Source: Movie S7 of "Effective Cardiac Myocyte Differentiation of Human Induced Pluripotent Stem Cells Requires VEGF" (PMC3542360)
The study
The authors treat human induced pluripotent stem cells (hiPSCs) in monolayer culture with activin A and BMP-4, then VEGF, to turn them into cardiac myocytes (hiPSC-CMs), and examine the resulting cells. Two hiPSC lines are used, UCBiPS7 (from cord blood cells) and PCBC16iPS (from neonatal skin fibroblasts); which line is filmed here is not stated.

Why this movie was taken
It is part of the functional tests of the hiPSC-CMs. Living cells were loaded with the calcium dye Fluo-3 AM (brighter when intracellular calcium rises) and superfused with extracellular solution at room temperature; no drug is mentioned for this movie. Single panel, widefield fluorescence, background subtracted, in false colour: the bar shown at the start runs from black/purple (low intensity) through blue, green and yellow to red/white (high). Images were acquired every 200 ms; no clock is printed, and many frames of the file are repeats. The length of the white scale bar is not stated.

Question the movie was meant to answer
How does intracellular calcium behave over time in these cells, and how does its timing compare from cell to cell?

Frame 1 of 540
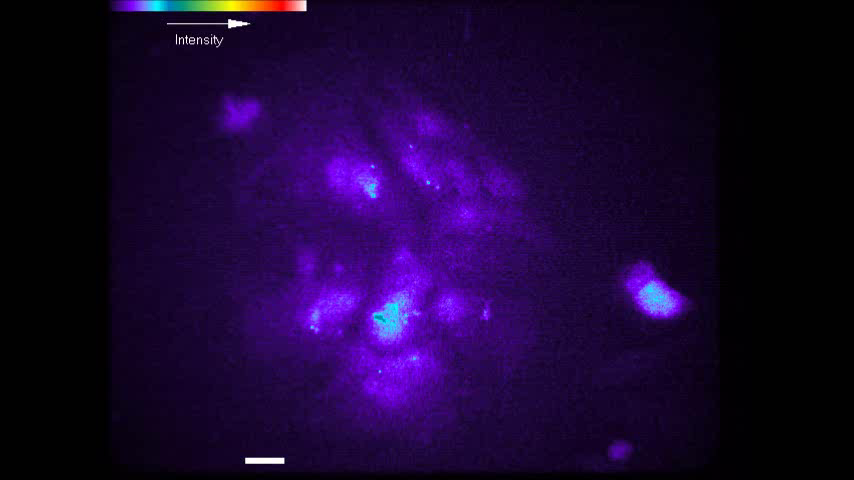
Most of these hiPSC-derived cardiac myocytes sit at low cytosolic calcium, as they would between beats. Fluo-3 is near the bottom of the intensity range across a loose cluster of cells, and in two of the three cells or small groups lying apart from it.

In cardiac myocytes generally, an action potential opens L-type calcium channels, and the entering calcium triggers ryanodine receptors to release more from the sarcoplasmic reticulum. The rise activates the myofilaments, then SERCA returns calcium to the store and the sodium-calcium exchanger expels the rest. In other work, hiPSC-CMs show spontaneous cell-wide transients that need both L-type entry and store release (PMC3069979). Gap junctions can carry the action potential between neighbours so that they release calcium nearly together. With no drug mentioned, the recording asks whether these cells cycle calcium on their own, and whether touching and isolated cells keep the same time.

One cell in the lower part of the cluster, a small focus at the inner edge of the upper-left cell, and the lower lobe of an isolated elongated cell are brighter than the rest. Because Fluo-3 is not ratiometric, this may mean higher calcium, but also more dye or a thicker, rounder cell. The smallest fixed-looking bright spots are probably dye trapped in organelles. A single frame cannot show whether any cell is rising or recovering.

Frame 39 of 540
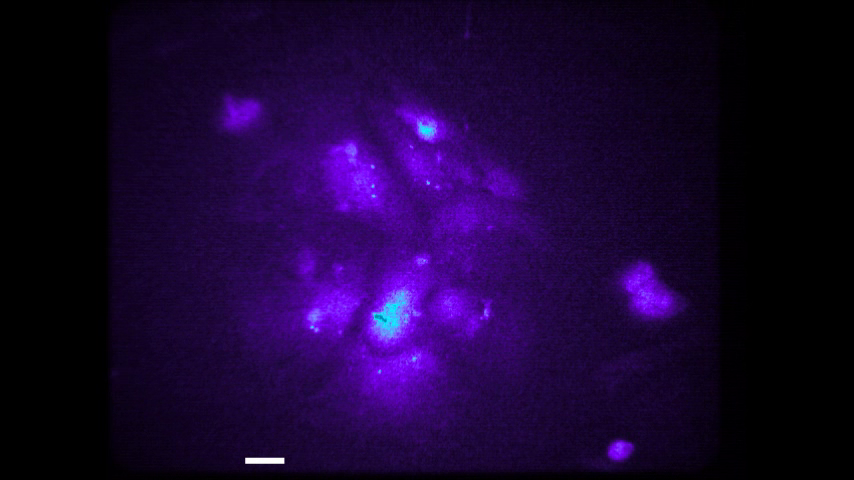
These myocytes are releasing calcium locally, each on its own schedule, while the cluster as a whole stays low. The uppermost cell of the cluster starts dim, raises Fluo-3 in a small patch, spreads it along much of its length, then shrinks back to a focus. The upper-left cell loses the signal at its inner edge, regains it there, loses it again, and ends with a weaker rise at its upper end. The isolated elongated cell falls, recovers and falls again, all in its lower lobe; its upper lobe hardly changes and may be a separate, quiet cell. Its early brightness was therefore at least partly calcium. At the end, the small round detached cell also begins to brighten.

An action potential normally raises calcium almost throughout a cell, so these patches look more like subcellular waves. Probably ryanodine receptor clusters trigger their neighbours by calcium-induced release while SERCA refills the store behind them; IP3 receptors could contribute. No shared beat occurs in this first 1.2 s or so, suggesting that contact does not synchronise these events. The persistently bright lower cell remains ambiguous, despite a transient extension of its signal.

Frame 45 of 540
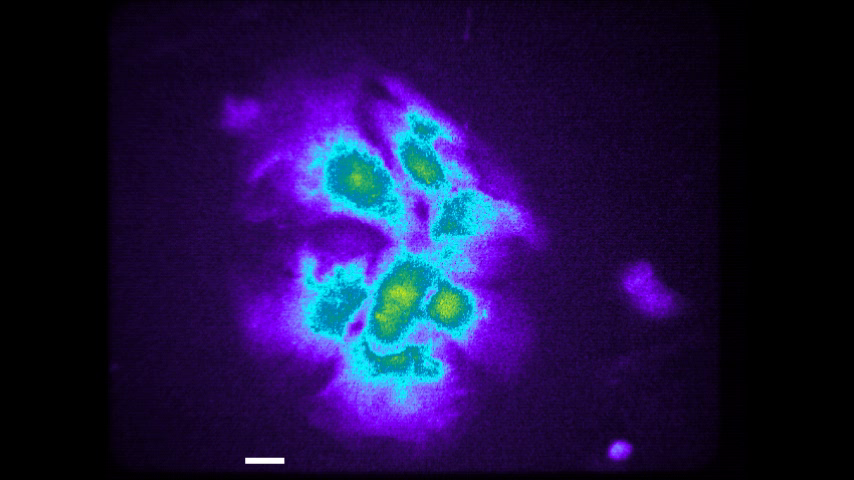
The touching myocytes now fire together: calcium floods nearly every cell of the cluster at once, in what looks like a shared beat. Between one 200 ms acquisition and the next, Fluo-3 goes from low, with only local foci, to high through whole cell bodies and out into thin margins that were barely visible. This corrects my suggestion that contact does not synchronise these cells: it leaves the local waves independent, but apparently not the global transient.

Calcium diffusing from cell to cell would usually take seconds, so an action potential probably crosses gap junctions, opening L-type channels and triggering sarcoplasmic release in each myocyte. The sampling is too coarse to identify the leading cell. The isolated elongated cell does not rise, which argues against an illumination change and fits a need for contact. The small round detached cell is brighter, but its rise began one acquisition before the cluster fired, so it was probably not driven by the beat. The brighter centres probably reflect greater thickness or nuclear dye, so peaks cannot be compared directly between cells.

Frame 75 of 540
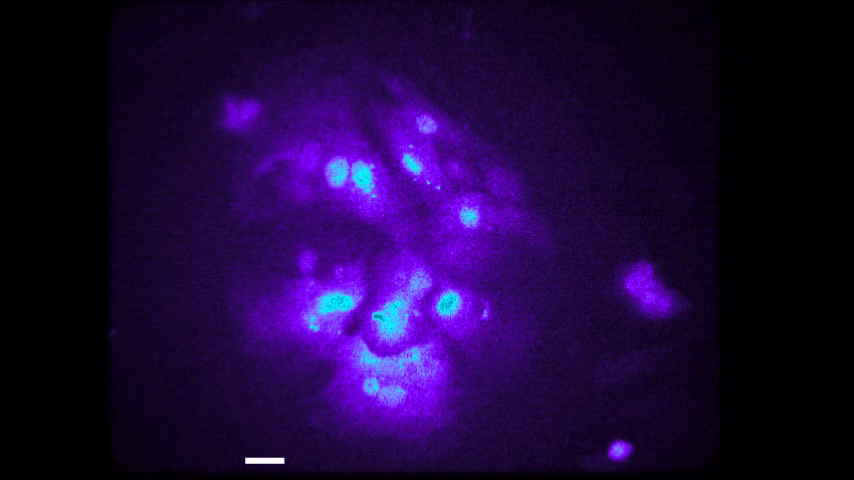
The coupled myocytes are now clearing the calcium they released together. Several cells first brighten a little further, then Fluo-3 falls across the whole cluster, presumably as SERCA refills the sarcoplasmic reticulum and the sodium-calcium exchanger expels calcium. Recovery is less uniform than onset: the large, persistently bright cell dims early while the rounder cell against it climbs further and stays high longer, perhaps through differences in store release, pump activity or dye load.

As the cytosol dims, compact oval bodies stand out, probably nuclei, with pairs suggesting two nuclei in the upper-left and lowest cells. In other cardiac myocytes nuclear calcium enters through pores, rises late and decays slowly (PMC6373492), though Fluo-3 can also be brighter in nuclei. Some foci I called local waves may therefore have been nuclei.

The isolated elongated cell rises and falls in its lower lobe while the cluster recovers, so it cycles calcium independently, although calcium release alone does not prove an action potential. The small round detached cell fades and then brightens a second time near the end, again with no rise in the cluster.

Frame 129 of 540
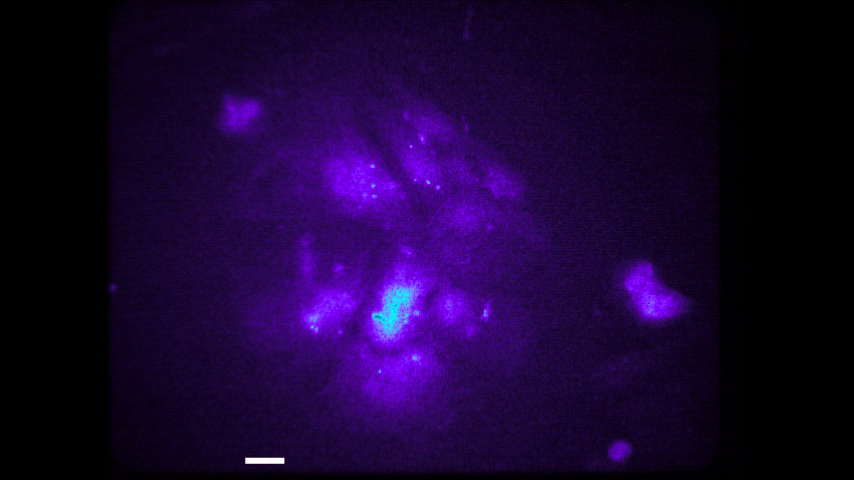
The coupled myocytes finish clearing the shared transient, then return to releasing calcium locally and out of step. Fluo-3 falls across the cluster, and the paired nuclei of the upper-left and lowest cells, which outlasted their cytosol, fade into it. This loss means their brightness was largely calcium, probably draining back through nuclear pores as SERCA and the exchanger lower cytosolic calcium, not simply extra dye.

With the cluster low, the upper-left cell brightens again in irregular patches, which then fade. These do not match its two oval nuclei, favouring cytosolic release over my suggestion that such foci were nuclei. The persistently bright lower cell later extends its signal toward its upper end while its neighbours stay dim, so part of its signal is active release. Refilled stores probably let ryanodine receptor clusters fire without an action potential, and these events do not spread to adjoining cells.

The isolated elongated cell brightens in its lower half, dims, then flares near its middle, keeping its own rhythm.

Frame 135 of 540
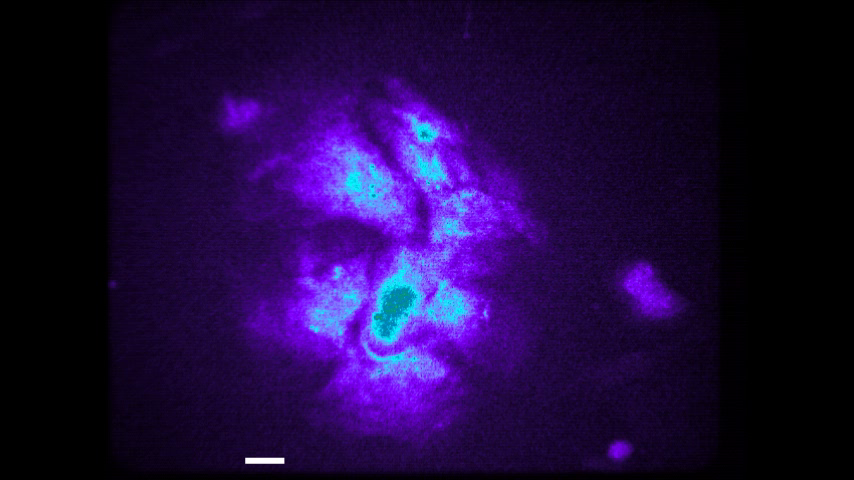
The coupled myocytes fire a second shared beat about 3.1 s after the first, so the first was not a one-off. Fluo-3 rises in nearly every touching cell and refills their thin margins, but to lower levels than the first time, as if this acquisition falls part-way up the stroke. Compared with the first beat, the cytosol of the upper-left cell, the cells at the upper end and the persistently bright cell are about half-way up, while the lowest cell and the outer margins are only about a quarter to a third of the way. This could be a conduction delay of a few tens of milliseconds or slower release in thin regions. None of the cells shows a growing local wave just beforehand, which fits an action potential crossing gap junctions and triggering store release in each cell. Its source, perhaps a spontaneously depolarising cell in the group, cannot be identified.

The persistently bright lower cell rises further with the others, so it probably shares the electrical trigger despite its high baseline, and its dye was not saturated. In the upper-left cell the early rise is in the cytosol rather than two compact ovals, consistent with nuclear calcium lagging.

The isolated elongated cell dims as the cluster fires, and the other detached cells barely change, strengthening the case that synchrony requires contact.

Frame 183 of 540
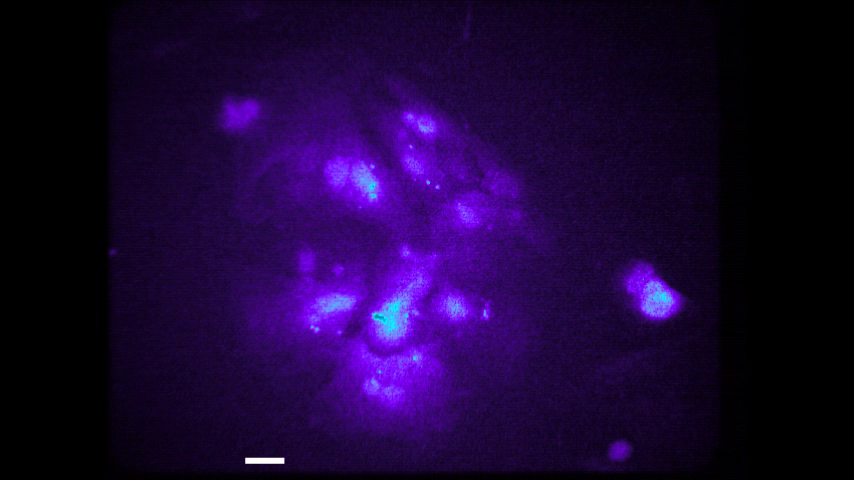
The coupled myocytes carry the second beat to its peak, hold it briefly, then clear it together, but not every cell releases as it did the first time. Fluo-3 climbs much further in every touching cell, stays near its peak in many for about 0.2 s, then drops steeply across the cytosol before a slower tail. The short hold may reflect a long action potential that keeps L-type entry going, with room temperature slowing SERCA and the exchanger.

The rounder cell now gives a smaller, shorter transient than in the first beat, while the large, persistently bright cell against it stays high longer than before. The other cells repeat closely, so dye loss or sampling cannot explain these opposite changes; store load or ryanodine receptor recovery probably differed between beats.

Nuclear calcium lags again: paired nuclei, hidden during the upstroke, become distinct and outlast the cytosol. The persistently bright cell separates into an oval, probably its nucleus, that fades and an irregular mass that remains, probably trapped dye or continuing release.

Later in recovery the uppermost cell flares again around its nucleus. The isolated elongated cell flares strongly just after the cluster's peak and again about a second later, keeping its independent timing.

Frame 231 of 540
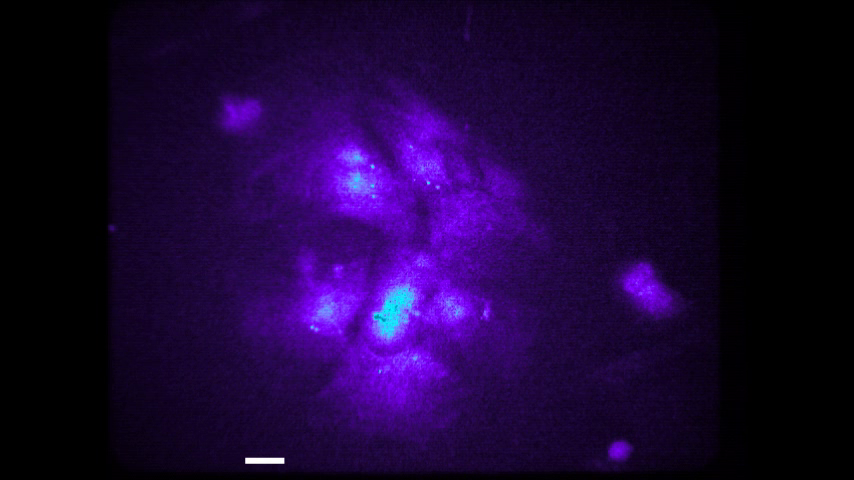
The coupled myocytes finish recovering, then begin a third shared beat, caught at the very foot of its upstroke. Fluo-3 is low across the cluster, then rises slightly in most touching cells at once. The first two intervals are similar, a little over 3 s, which points to a rhythmic pacemaker, probably spontaneous depolarisation of one or more cells, rather than chance calcium release.

Between beats, the paired nuclei fade as calcium drains from them, and local releases pass from cell to cell without recruiting neighbours. The uppermost cell's flare extends toward its tapered end and fades; the persistently bright cell flares at its upper end; a small patch then flares just beyond that end, near the middle of the cluster. In the last acquisition before the beat, the upper-left cell lights a focus at its inner edge while the cell below the uppermost lights small spots. These last releases come close enough to have added depolarising exchanger current, but closeness in time does not make them the trigger.

As the beat begins, the upper-left cell is furthest along, rising irregularly, and the lowest cell has barely started. The lead may include the upper-left cell's own local release. The isolated elongated cell flares about twice beforehand, then dims as the cluster fires, so it still does not follow the shared beat.

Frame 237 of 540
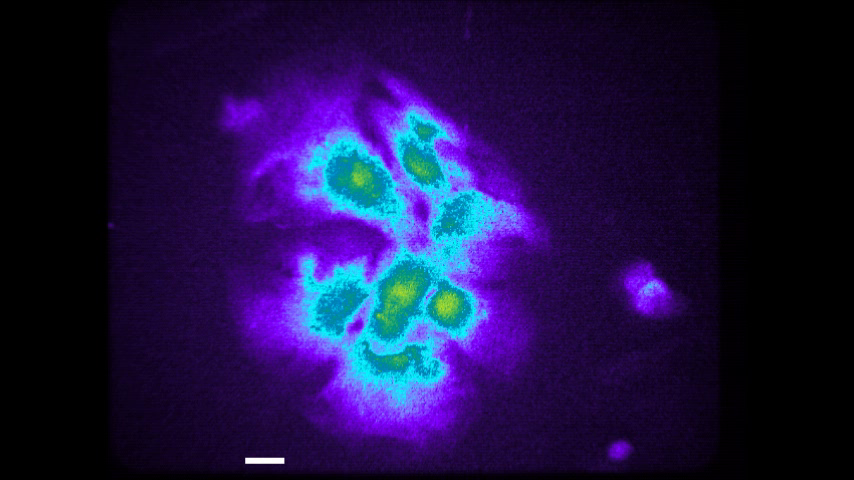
The coupled myocytes complete most of the third beat's upstroke within one 200 ms step. Fluo-3 climbs steeply in every touching cell, again favouring an action potential passing through gap junctions over calcium diffusing between cells. The slow start and steep continuation fit L-type calcium entry amplified by ryanodine receptor release, though where sampling falls on the upstroke could also create that impression.

The rounder cell, which gave a reduced transient in the second beat, again becomes one of the brightest, as in the first. Its neighbours' levels are much as before, so its store release has probably recovered, rather than its light simply reflecting thickness. The persistently bright lower cell now peaks in its previously dim upper part, showing that the beat recruits release beyond its lasting mass. Paired nuclei are not yet distinct in the upper-left and lowest cells, consistent with cytosol leading.

The isolated elongated cell brightens only in a small central patch, more like another local release than a shared beat; the overlap in timing is probably chance.

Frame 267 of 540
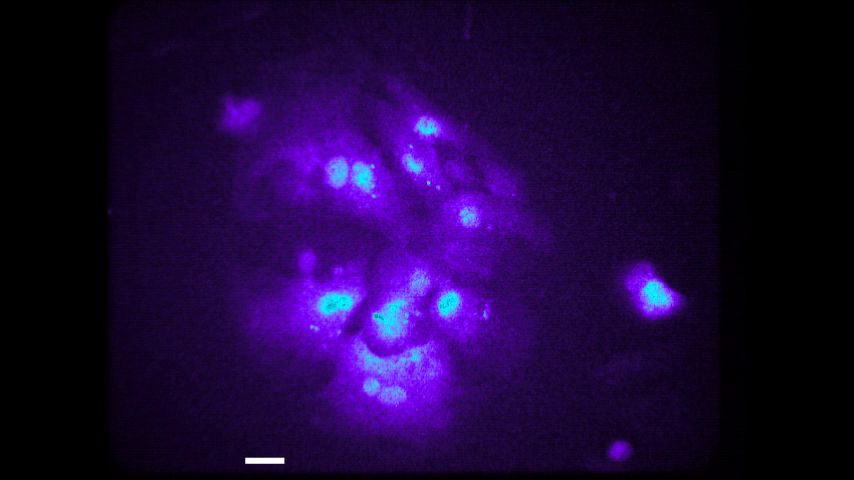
The coupled myocytes pass the peak of the third beat and clear most of it together in about a second. Nuclear calcium shows a slow fall and, in several cells, a delayed rise: Fluo-3 is still high in compact nuclei, including the upper-left pair, while the surrounding cytosol has levelled off or dimmed. Cytosolic signal drops fast, presumably through SERCA and the exchanger, leaving nuclei to fade more slowly.

The rounder cell climbs further, stays high across its body, then shrinks to one bright oval that is probably its nucleus. The persistently bright cell does the reverse: its lower mass falls almost at once, then its upper oval fades. Both repeat the first beat rather than the second, so these two touching cells appear to alternate large and small releases in opposite phase. In other work such calcium alternans arises when release sites or stores have not recovered fully from the previous beat (PMC8539281), a likely but untested cause here.

The isolated elongated cell brightens at its lower end, dims, then flares strongly as the cluster recovers. Its calcium cycling remains out of step with the coupled cells.

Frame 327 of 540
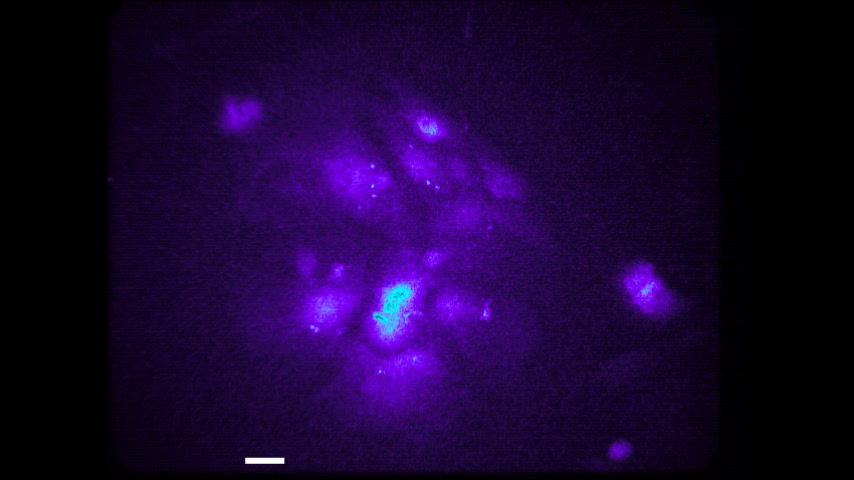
The coupled myocytes finish clearing the third beat and return to local release, so this alternation with shared beats has now repeated. Fluo-3 fades last from the compact nuclei, including the paired ones, until they merge into dim cytosol, again fitting slow nuclear calcium exit.

Once the cluster is low, the uppermost cell flares beside its nuclear region, the signal spreads along the cell body, and it then contracts to a small focus. This probably reflects a calcium wave passed between ryanodine receptor clusters in a refilled store. Later, the persistently bright cell flares toward its upper end while its lasting mass stays lit. Neither event brings up the neighbouring cells, so release alone does not recruit the group.

From the earlier spacing, a fourth beat should be close, but none has begun. The late flare could precede it by chance or add depolarising exchanger current; this frame cannot decide.

The isolated elongated cell falls, brightens again and falls, flaring about once a second, roughly three times as often as the cluster. Its flares usually start near the middle and move into the lower end, more like a regular intracellular wave than a random release; its upper lobe still takes no part.

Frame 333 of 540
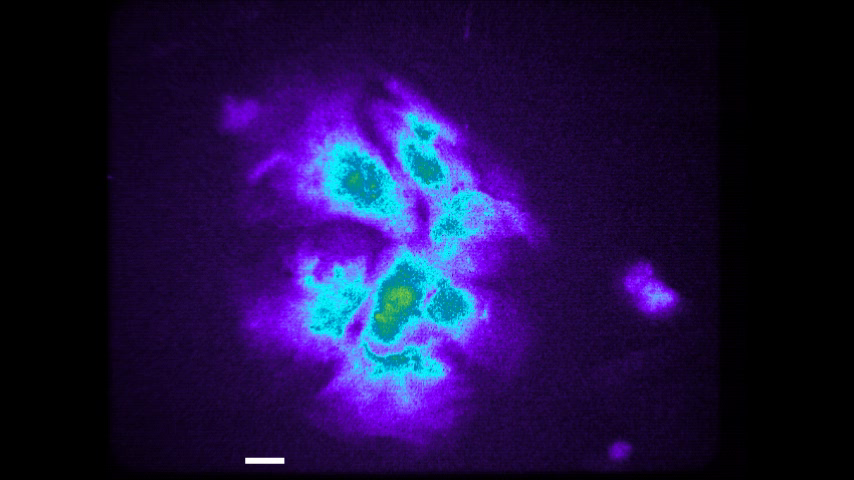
The coupled myocytes fire their fourth shared beat, about 3.2 s after the third, which strengthens the case for a rhythmic pacemaker. Within one sampling step Fluo-3 jumps in nearly every touching cell and fills their thin margins, as expected if an action potential crosses gap junctions and triggers L-type entry and store release in each cell. As in the second beat, the lowest cell and the outer edge on the far side from the upper-left cell are less advanced than the upper-left and persistently bright cells. A small conduction delay or slower release in those regions could explain this; 200 ms sampling cannot separate them.

The persistently bright cell now reaches the highest signal, after a flare that was still present just beforehand, while the rounder cell against it is well below its level at the previous onset. Similar extensions of the bright cell's signal were noted before earlier beats, though one subsided first. It is therefore a possible pacemaker, but late flares could equally mean that its store has refilled.

The upper-left cell again rises irregularly rather than as two ovals, consistent with cytosol leading nuclei. The isolated elongated cell merely shifts its signal toward its lower end, and the other detached cells do not rise.

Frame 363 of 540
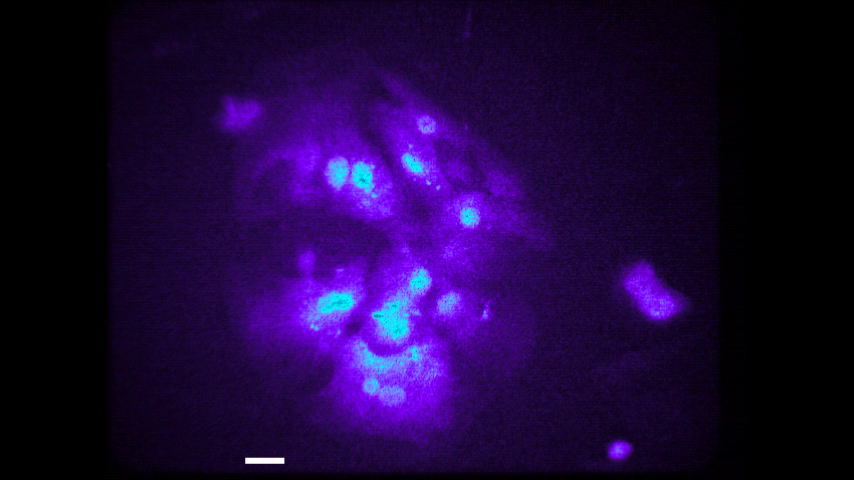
The coupled myocytes peak and clear the fourth beat in an orderly way, most of them releasing about as much calcium as before. Fluo-3 climbs further in every touching cell, stays close to its peak for about 0.2 s in many, then the cytosol drops steeply, presumably through SERCA and the exchanger, before a slower tail.

Two touching cells again depart from this in opposite ways. The rounder cell gives a small, short transient, as in the second beat, and the persistently bright cell a large, prolonged one. With small and large responses now alternating over four beats, calcium alternans in opposite phase is the best reading. If the group shares one action potential, the difference probably lies in each cell's own store release, not in whether it is excited.

The compact nuclei emerge as the cytosol falls: the upper-left pair first, then those of the lowest cell, again fitting slower nuclear calcium exit. The persistently bright cell ends as its fading upper nucleus and irregular lower mass.

The small round detached cell brightens once the cluster is well into recovery, then partly fades, as it did after the first beat. It therefore probably cycles calcium on its own schedule, as the isolated elongated cell does.

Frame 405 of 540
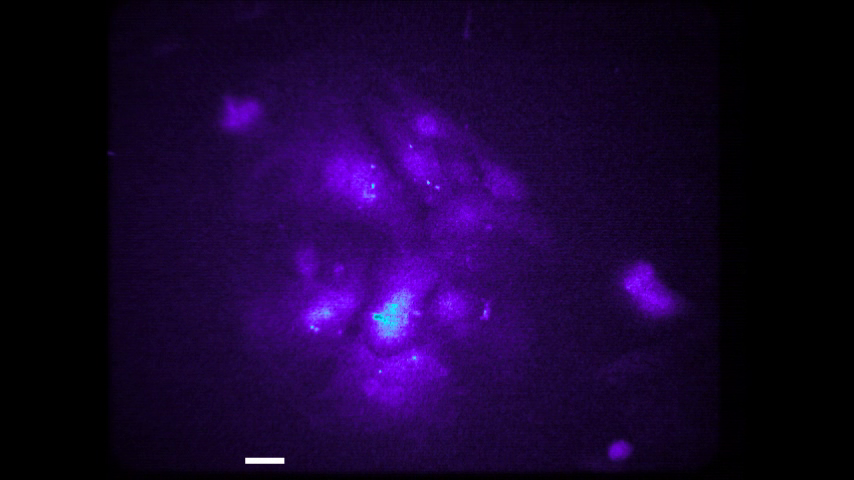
The coupled myocytes finish clearing the fourth beat, and local release resumes in individual cells before recovery is complete. Fluo-3 drains from the nuclei last, until the upper-left pair merges into its cytosol and the lowest cell's pair is barely distinct.

While those nuclei are still fading, the uppermost cell flares at its nuclear region, stays bright briefly, then falls back. The flare begins less than half a beat interval after the shared upstroke, so this cell's ryanodine receptors have probably already recovered and its store has refilled enough to release again. Perinuclear release could also feed calcium into its nucleus. The same cell flared after the third beat, suggesting a recurrent release site, and its neighbours again keep dimming.

Near the end, the cell left of the persistently bright one brightens slightly beside its faded nucleus, perhaps starting another local release. The isolated elongated cell fires a brief flare near its middle, unmatched in the cluster, and is low again by the next sampled moment.

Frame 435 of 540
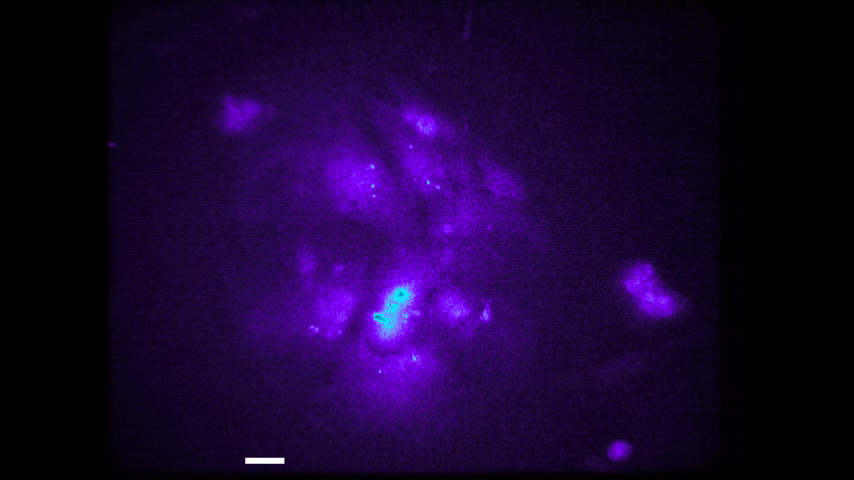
The coupled myocytes are between beats, and several release calcium locally and one after another while the group stays quiet. Fluo-3 first fades in the cell left of the persistently bright one, so the rise I flagged there was brief and did not grow. The upper-left cell then lights a focus at its inner edge, which disperses. Next, the uppermost cell flares at a focus, spreads the signal toward its tapered end and dims, probably as ryanodine receptor clusters trigger one another. This cell has now flared twice since the fourth beat, so its local release recurs faster than the shared rhythm.

Finally, the persistently bright cell flares at its upper end as a fifth beat falls due. Similar extensions preceded the last three beats, making a link more plausible, but a refilled store could impose the same timing without pacing the group.

The isolated elongated cell meanwhile flares, mainly in its lower half, and recovers without any cluster-wide response.

